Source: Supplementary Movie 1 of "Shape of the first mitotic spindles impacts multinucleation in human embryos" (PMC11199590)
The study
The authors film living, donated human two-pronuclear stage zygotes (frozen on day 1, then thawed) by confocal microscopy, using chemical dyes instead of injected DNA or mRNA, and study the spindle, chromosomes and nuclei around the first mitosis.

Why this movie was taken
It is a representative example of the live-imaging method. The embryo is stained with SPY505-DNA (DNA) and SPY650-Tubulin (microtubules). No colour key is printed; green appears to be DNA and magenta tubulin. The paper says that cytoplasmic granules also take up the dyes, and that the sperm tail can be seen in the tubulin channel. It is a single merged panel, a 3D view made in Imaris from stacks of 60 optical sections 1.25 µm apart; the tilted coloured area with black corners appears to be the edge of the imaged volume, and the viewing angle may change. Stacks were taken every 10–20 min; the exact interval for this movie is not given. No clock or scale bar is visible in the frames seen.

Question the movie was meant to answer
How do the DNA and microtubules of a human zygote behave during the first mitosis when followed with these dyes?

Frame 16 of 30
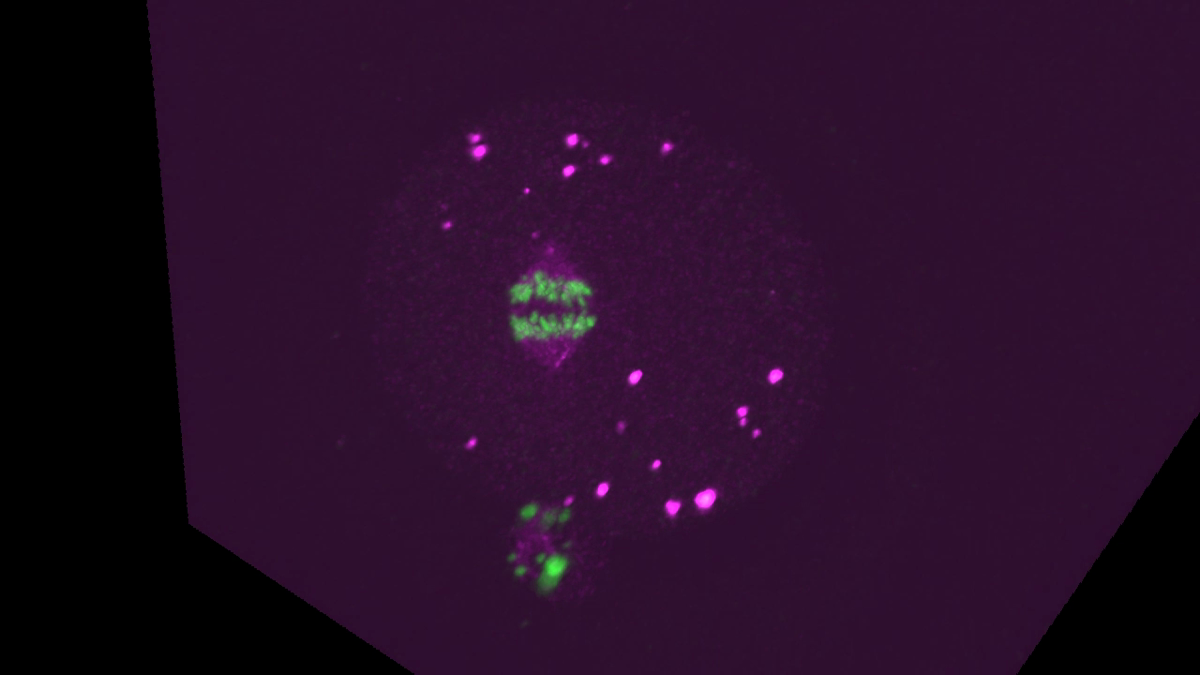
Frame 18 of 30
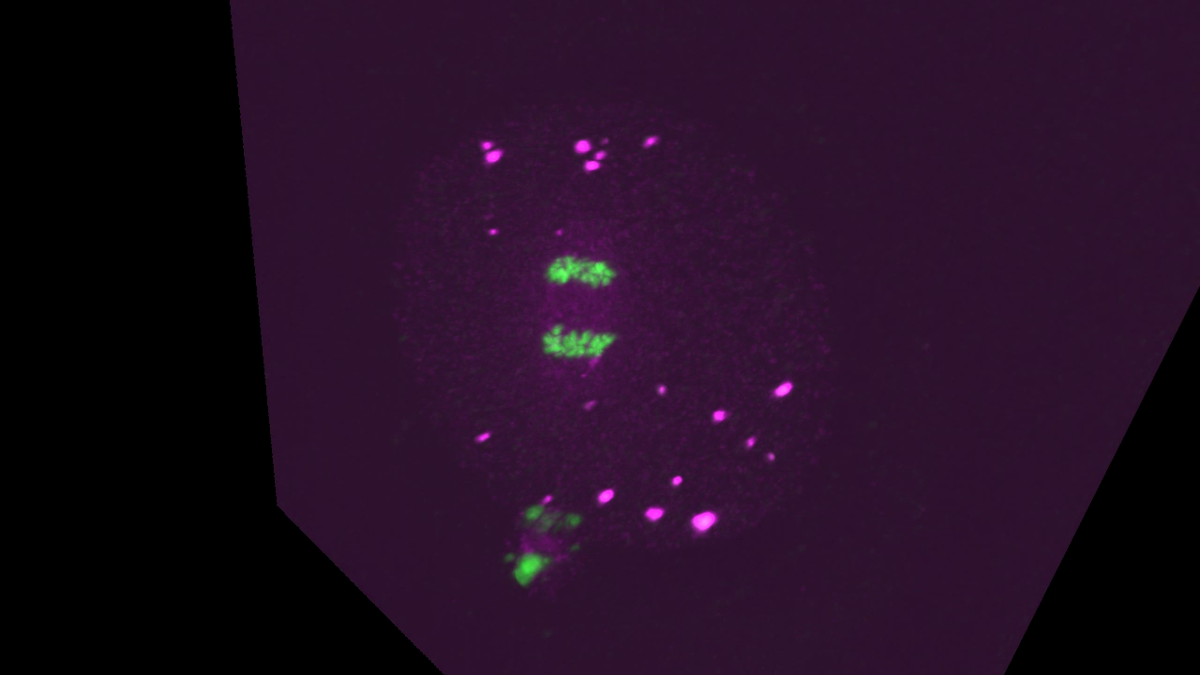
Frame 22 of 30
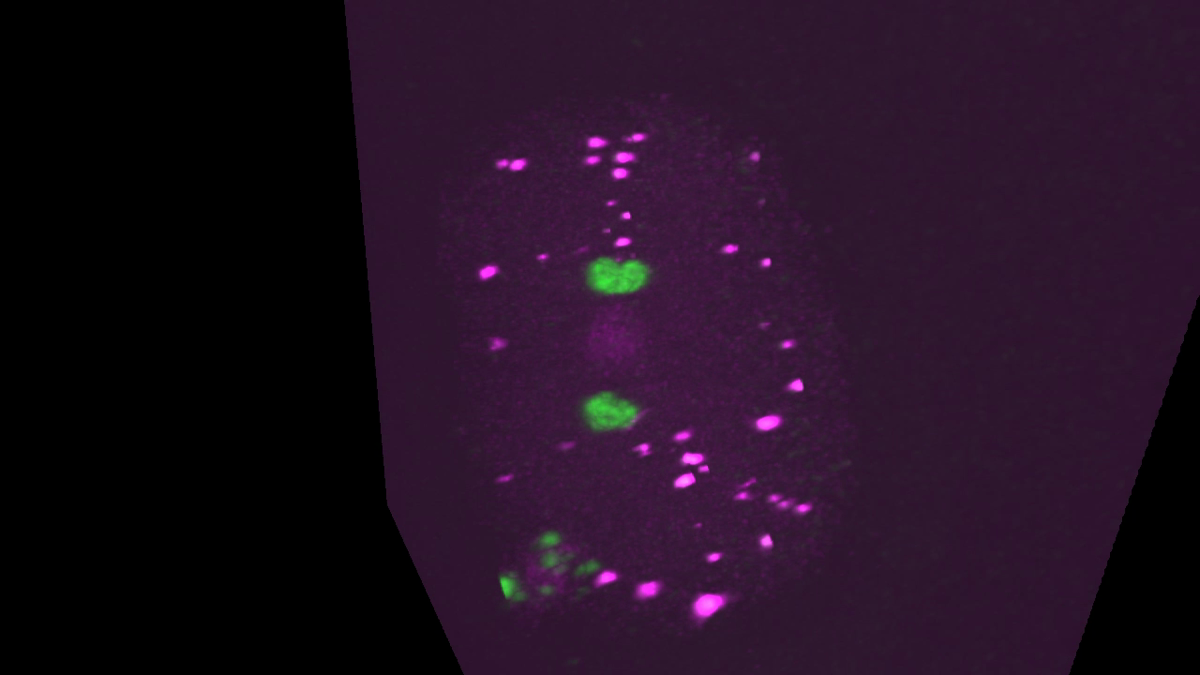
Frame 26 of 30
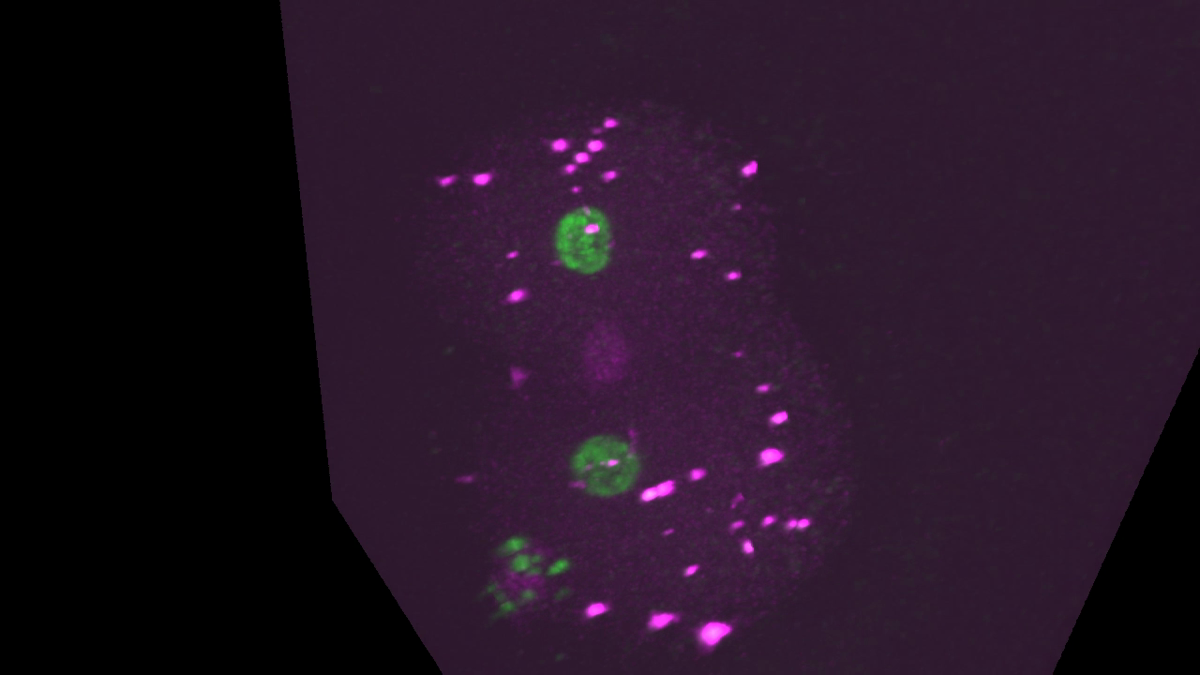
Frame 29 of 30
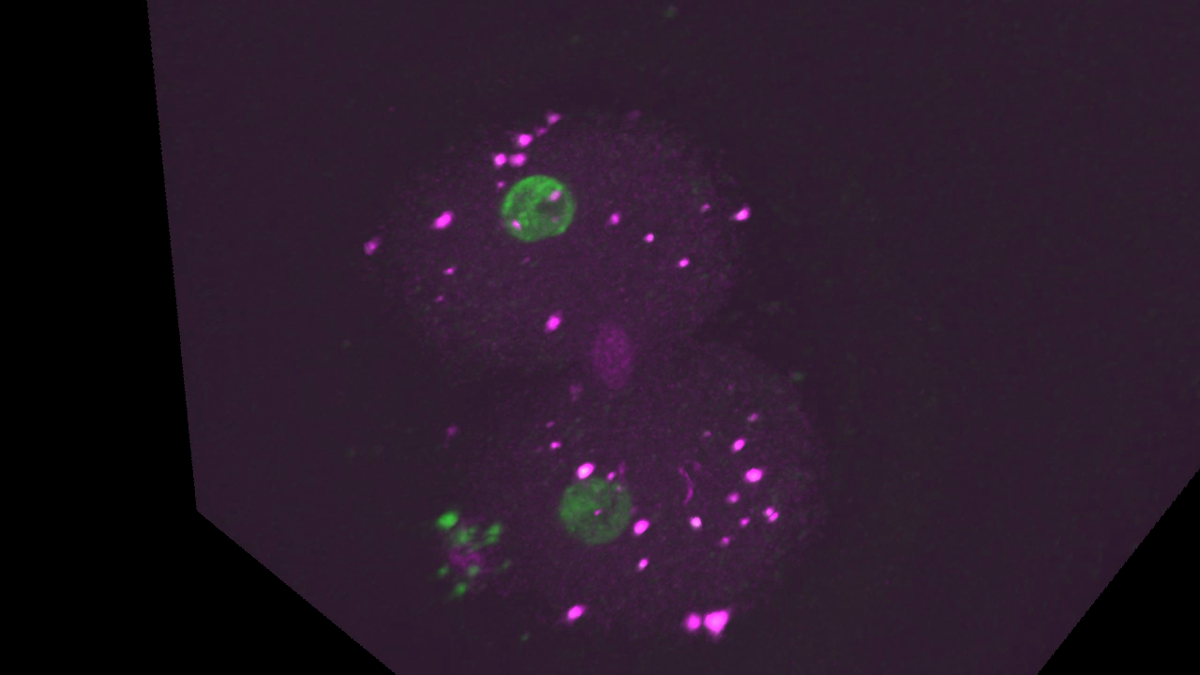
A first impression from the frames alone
The chromosome set overtakes the probable sperm tail, which changes from leading to trailing it. Frames: the rod lies poleward of its chromosome set in frames 16-21, hugs the pole-facing flank in 22-23, lies beside the nucleus in 24 and on the midzone-facing flank in 25-30. By rough reading relative to the midzone tubulin, the rod hardly advances over frames 20-24 while the set keeps moving out. Over frames 22-29 it covers less than about half the nucleus's travel. My note 7 said only that it stayed beside the nucleus and missed this change of side. Established: the sperm axoneme is linked to a centriole, and a centrosome usually leads a nucleus pulled outward by dynein. Inference: the tail may have come off the working centrosome, the centrosome may have moved round the nucleus, or the nucleus may be carried by forces on its envelope rather than on this centrosome. Rotation of the view could produce part of the change.

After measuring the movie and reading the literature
Sperm tail changes side of the new nucleus
In one filmed human embryo, a short sperm tail piece that lay ahead of the chromosomes after they separated ended up along the flank and inner side of the new nucleus; a second embryo shows the first half of this change, and the cause is untested.

What cannot be settled comes first. Only rotated 2D renderings exist, no centriole is labelled, and the full change of side was measured in one embryo of five with a traceable tail. The cause is therefore untested.

At the first human mitosis the sperm tail marks one spindle pole; the paper says so for all imaged zygotes and labels the rod in this embryo as tail. In Movie 1 the rod is at the lower pole in metaphase and early anaphase. Its outer end is 30 px poleward of the chromosome set in frames 20-21, 15 px at 22-23, 7 px on the midzone side of the nuclear centre at 25-26, 17-20 px at 27-28, and 12 px at 29. The change of side is thus present in projection, with the outer end finishing just past the equator and the free inner end toward the midzone.

Two details of the first reading fail. The rod does not stop: it covers 43-68% of the nucleus's travel depending on window and reference. Nor is it left in the cytoplasm: from frame 22 its outer end is within about 4 px of the DNA edge, and its sideways offset grows as the nucleus swells.

View rotation is the main threat. Six frame pairs look like one time point drawn at two angles, one pair less surely. In five the rod's axial position changes by under 1 px; in one, 27/28, by 3.3 px in the direction of the finding. Rotation probably adds something but is unlikely to give all 50 px; it was not measured between the other frames.

Of five other movies, Movie 5 shows the passage from ahead to flank and then over the nucleus, Movies 4 and 6 are compatible but unreadable in the middle, Movie 2 does not show it, and Movie 3 has no traceable tail.

Two explanations remain close. A centrosome carrying the tail may slide on the envelope, as centrioles do in epithelial cell lines, usually toward the bridge. Or a loose tail may be passed by a swelling, moving nucleus; cattle two-cell embryos with the flagellum apart from centrosomes fit this, though later cattle embryos have a centriole at the axoneme.

Figures 1 and 3 and Supplementary Fig. 6 were viewed; Figures 2, 4, 5 and 6 were not. The passages read do not describe the tail's later side. I rate this a new case of a known kind, of modest interest. Raw stacks, and fixed telophase embryos stained for centrin and lamin, would decide.

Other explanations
(1) Passive geometry: a detached or loosely held tail is passed by a rounding, swelling, outward-moving nucleus. For: nuclear half-extent grows from 12 to about 30 px, rod slower than nucleus, cattle 2-cell flagella found apart from centrosomes. Against: stays at the flank f22-29. Not separable here. About 0.35.

(2) View rotation as main cause. For: one projection only, view rotates throughout, 27/28 alone gives 3.3 px in the needed direction; if every one of the 8 frame steps did the same it would give about 26 of the 50 px, and rotation in the non-pair steps could not be measured. Against: the other five pairs give 0.1-0.6 px, the mean is about 0.3 px per step, and granule parallax is mostly sideways. About 0.15.

(3) Identity error. For: frames about 10 min apart; the rod is about 25 px (about 6 um), far shorter than a whole sperm tail; a second curved filament lies nearby in late frames; the displayed set of granules changes, so the volume may be clipped. Against: similar length and brightness in successive frames, and the authors label it as tail up to 2:50. About 0.08.

(4) Nucleus carried by envelope forces rather than by this centrosome: compatible with (1) and with the best explanation, not tested.

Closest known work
PMC2893098 (opened; nearest): centrioles in HeLa, MCF 10A and KP-7.7 cells migrate along the new nuclear envelope in 44-75% of imaged cells, usually one way toward the intercellular bridge. Same: direction, envelope contact, stage. Left as new: a sperm tail in a living human zygote, in 1 embryo, with no centriole marker.

PMC10177215 (opened): bovine serial EM; axoneme tip at a polar corpuscle in late anaphase-telophase; flagellum not with centrosomes in two 2-cell embryos; atypical centriole at the axoneme at 7 and 14 cells. Differs: fixed cattle embryos; no side-of-nucleus description in the parts read.

PMC5992222 (opened): axoneme-attached centriole at one spindle pole of bovine zygotes; cites association of the axoneme with one spindle pole in human zygotes. Differs: nothing on telophase in the passages read.

PMC8563290 (not opened, abstract only): bovine dual spindles with paternal centrosomes.

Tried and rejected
Projection-only was tested with same-time pairs: five pairs speak against it, one (27/28) gives 3.3 px in its favour, non-pair steps could not be tested. A camera fit to the volume edges was not done. 'Tail left behind in the cytoplasm' was rejected because the outer end stays at the DNA edge in projection from f22; contact in depth is untested. Midzone fit at f28-29 discarded. Movies 4, 5 and 6 were viewed, not measured; in 4 and 6 frames 20-23 are unreadable.

